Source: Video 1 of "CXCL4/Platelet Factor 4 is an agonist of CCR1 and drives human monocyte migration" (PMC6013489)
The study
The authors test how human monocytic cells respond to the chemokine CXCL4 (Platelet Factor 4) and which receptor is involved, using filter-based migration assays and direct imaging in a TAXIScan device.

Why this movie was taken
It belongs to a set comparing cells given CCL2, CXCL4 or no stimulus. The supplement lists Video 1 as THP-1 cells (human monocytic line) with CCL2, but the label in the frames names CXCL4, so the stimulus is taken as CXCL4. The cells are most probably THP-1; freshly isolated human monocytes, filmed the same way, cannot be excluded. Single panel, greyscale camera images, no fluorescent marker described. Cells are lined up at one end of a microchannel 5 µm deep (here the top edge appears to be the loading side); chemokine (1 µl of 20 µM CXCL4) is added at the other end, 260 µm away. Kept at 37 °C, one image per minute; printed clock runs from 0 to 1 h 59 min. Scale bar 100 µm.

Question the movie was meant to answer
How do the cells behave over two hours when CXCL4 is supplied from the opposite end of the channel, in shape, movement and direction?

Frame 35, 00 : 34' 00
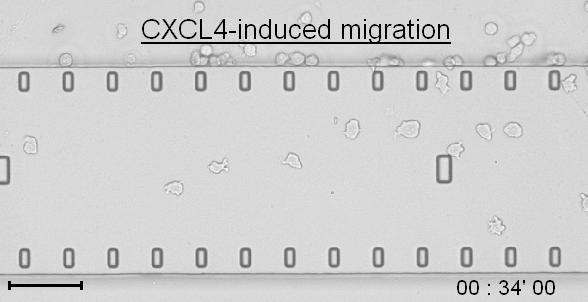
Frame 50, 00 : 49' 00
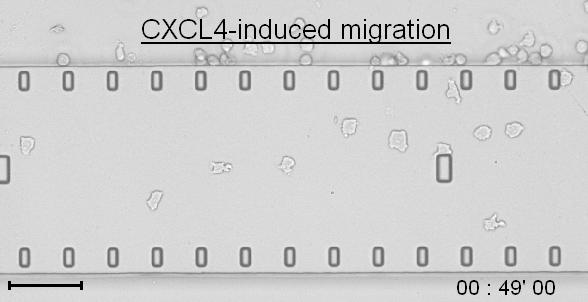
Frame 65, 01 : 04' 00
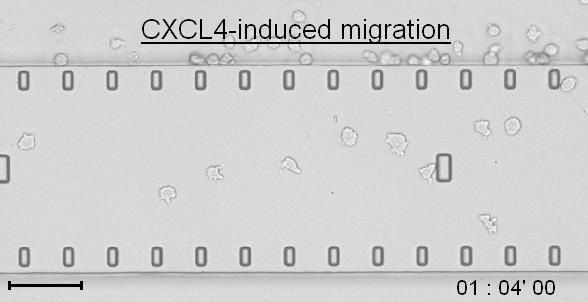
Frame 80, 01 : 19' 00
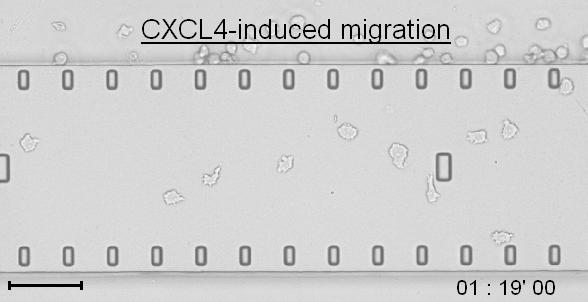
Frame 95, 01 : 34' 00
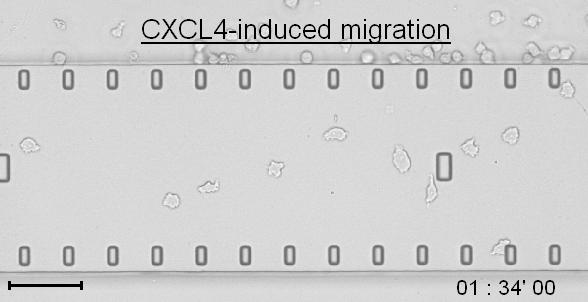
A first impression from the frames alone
The stall may be a switch from migration to adhesive residence rather than a loss of guidance. Seen: after the near-common stall around minutes 28-31, almost all cells inside neither advance quickly nor leave. Only one returns to the loading side, and one begins to exit at the CXCL4 end. They keep remodelling their edges, and many become broad and rounded. The earlier film of unstimulated cells ended with an empty channel. The notes consider gradient loss and desensitisation. A third reading is that CXCL4 first permits crawling and then engages an adhesion or arrest programme that holds cells in place. Established: CXCL4 is a weak classical chemoattractant in many assays, is linked to monocyte arrest and activation, and binds glycosaminoglycans. Inference: retention, more than attraction, may be the main CXCL4 effect here.

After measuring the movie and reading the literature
Crawling cells stall together after half an hour
In one film, cells crawling toward CXCL4 nearly all stop advancing about half an hour in and stay where they are; they lose direction at the same time and later creep toward CXCL4 again, so there is no need to suppose they have been glued in place, though the cause was not tested.

Untested first: no film has a gradient tracer, an adhesion measurement, a renewed gradient or uniform CXCL4, and the one other THP-1 film with a chemokine (CCL2) could not be opened. The cause of the stall cannot be settled here.

What is seen. THP-1 cells (most probably) crawl toward CXCL4 and then stop advancing near minute 29. Of 11 cells tracked after correcting 5 px of drift, 8 have break points between 26.5 and 30.5 min, and 10 of 10 retained cells slow across minute 30. Speed falls from 4.2 to 1.1 um/min. Nine stay to the end or nearly so; one leaves sideways, one reaches the CXCL4 end late. The observation holds. "Broad" is too strong: 8 of 10 cells become rounder, and the 6 with clean outlines gain 0-12 % in area.

Adhesive residence rather than lost guidance? Guidance is lost: forward cosine falls from 0.83 to 0.08. Residence then follows from slowness: a random walk with the cells' own later motility and depths predicts about 0.05 exits in 89 minutes. The unstimulated film that emptied held cells only 20-70 um deep, against 82-217 um here, so it is not a fair retention control. Nor is the stop complete: after minute 60, 10 of 10 cells move toward CXCL4, by 29 um on average. The effect is absent in the one other CXCL4 film (monocytes), while CCL2 monocytes slow and stay. None of this measures adhesion, so arrest stays possible (15 %).

Best account, by inference (45 %): the gradient in this chamber became too shallow. Stall time does not depend on when a cell entered. In controlled channels dendritic cells stop when a chemokine gradient is removed, and under agarose they lose direction as it flattens. Against this account: CXCL4 monocytes keep advancing; two cells break at 23-23.5 min and entry ends at minute 23, before the stall; the later return of direction is not predicted by simple flattening; and desensitisation timed from a shared exposure would also be synchronous (20 %). A chamber event is possible too (15 %), since CCL2 monocytes slow, and unstimulated THP-1 cells start moving, at a similar time.

In print. The authors measured THP-1 velocity and direction over the first 30 minutes; Fig. 3 has no time axis and Fig. 4 no time course. I found no mention of the stall. What is new is small: one film in which the stated 30-minute window ends where directed migration ends.

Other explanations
1. Adhesive residence or arrest programme (the reader's reading), about 15 %. For: cells slow and stay; 8 of 10 become rounder; area rises 0-12 % in the 6 of 6 cleanly outlined cells; timing from a common exposure could be synchronous. Against: guidance itself is lost at the stall; 10 of 10 later move toward CXCL4; no stall in the CXCL4 monocyte film; stall-and-stay also with CCL2. Contact area and adhesion were not measured and the 5 um ceiling limits what outline area can say, so it is not excluded.
2. Receptor desensitisation or internalisation, about 20 %. For: half an hour is the incubation used for the CCR1 endocytosis assay (Methods; Fig. 7 caption, figure not viewed); common exposure could give synchrony; later recovery could give the returning drift. Against: nothing decisive here; CXCL4 monocytes did not stall.
3. Event in the chamber, such as settling of loading flow or a temperature change, about 15 %. For: in the CCL2 monocyte film mean speed halves between the 20-30 and 30-40 min bins (2.07 to 1.01 um/min); in the unstimulated THP-1 film all 5 tracked cells, quiet until about 22 min, start moving and are gone by about 52; in the unstimulated monocyte film one round body drifts 26 px in 32 min, then stands still (not drift-corrected). Against: the main-film cells crawl with changing shapes; the body slows smoothly, not in a step, and is one body; CXCL4 monocytes show no change then.
4. Stage drift, repeated frames or splice: rejected. Remaining about 5 %: other causes.

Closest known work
Nearest opened: PMC9395945 (passages): dendritic cells depolarise and stop within seconds when a CCL19 gradient is removed, and persist poorly in shallow or flat gradients. Same: direction and advance lost together. Differs: cell, chemokine, a controlled gradient. Left as new: only that one THP-1 CXCL4 film shows such a stall near 29 min, with weak forward drift later.
PMC6013489 (source, opened): same experiment; measures the first 30 min; stall not described in the parts read.
PMC8033042 (passages): dendritic cells lose direction as a CCL19 gradient flattens, gradually over hours.
PMC6036231 (passages): THP-1 in TAXIScan for 1 h with CCL2 or CXCL17; no mid-assay stall in the passages read.
PMC10585365 (one passage): PF4 discussed as a Mac-1 ligand on macrophages; adhesion plausible, not shown here.
PMC8305033 and PMC2481302 (abstract openings only): monocyte arrest by CXCL4 on endothelium; endothelial adhesion to immobilised CXCL4.

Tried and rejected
Drift or splice as cause: rejected. A dark speck in mid-channel is fixed to the camera and was useless as a flow tracer. Template following of a bright body in the CCL2 film failed after one to three frames and is not used. The unstimulated THP-1 film as a retention control: rejected, since its cells were about 20-70 um deep against 82-217 um. Use of the end of recruitment as support for a common stall: dropped on checking, since entry past 40 um ended at minute 23, before the stall. "Not broader" from pooled medians: narrowed, since 6 of 6 clean outlines rise by 0-12 %. Monocyte tracks in a check are fragments (34 with CXCL4, 61 with CCL2), and fixed marks below the CXCL4 channel were included in its averages, which lowers the mean advance there; they give film averages, not cell counts. THP-1 CCL2 film refused, after one opening went to a duplicate. Searches 28, 29 and 36 gave no report of this stall in titles and abstract openings.

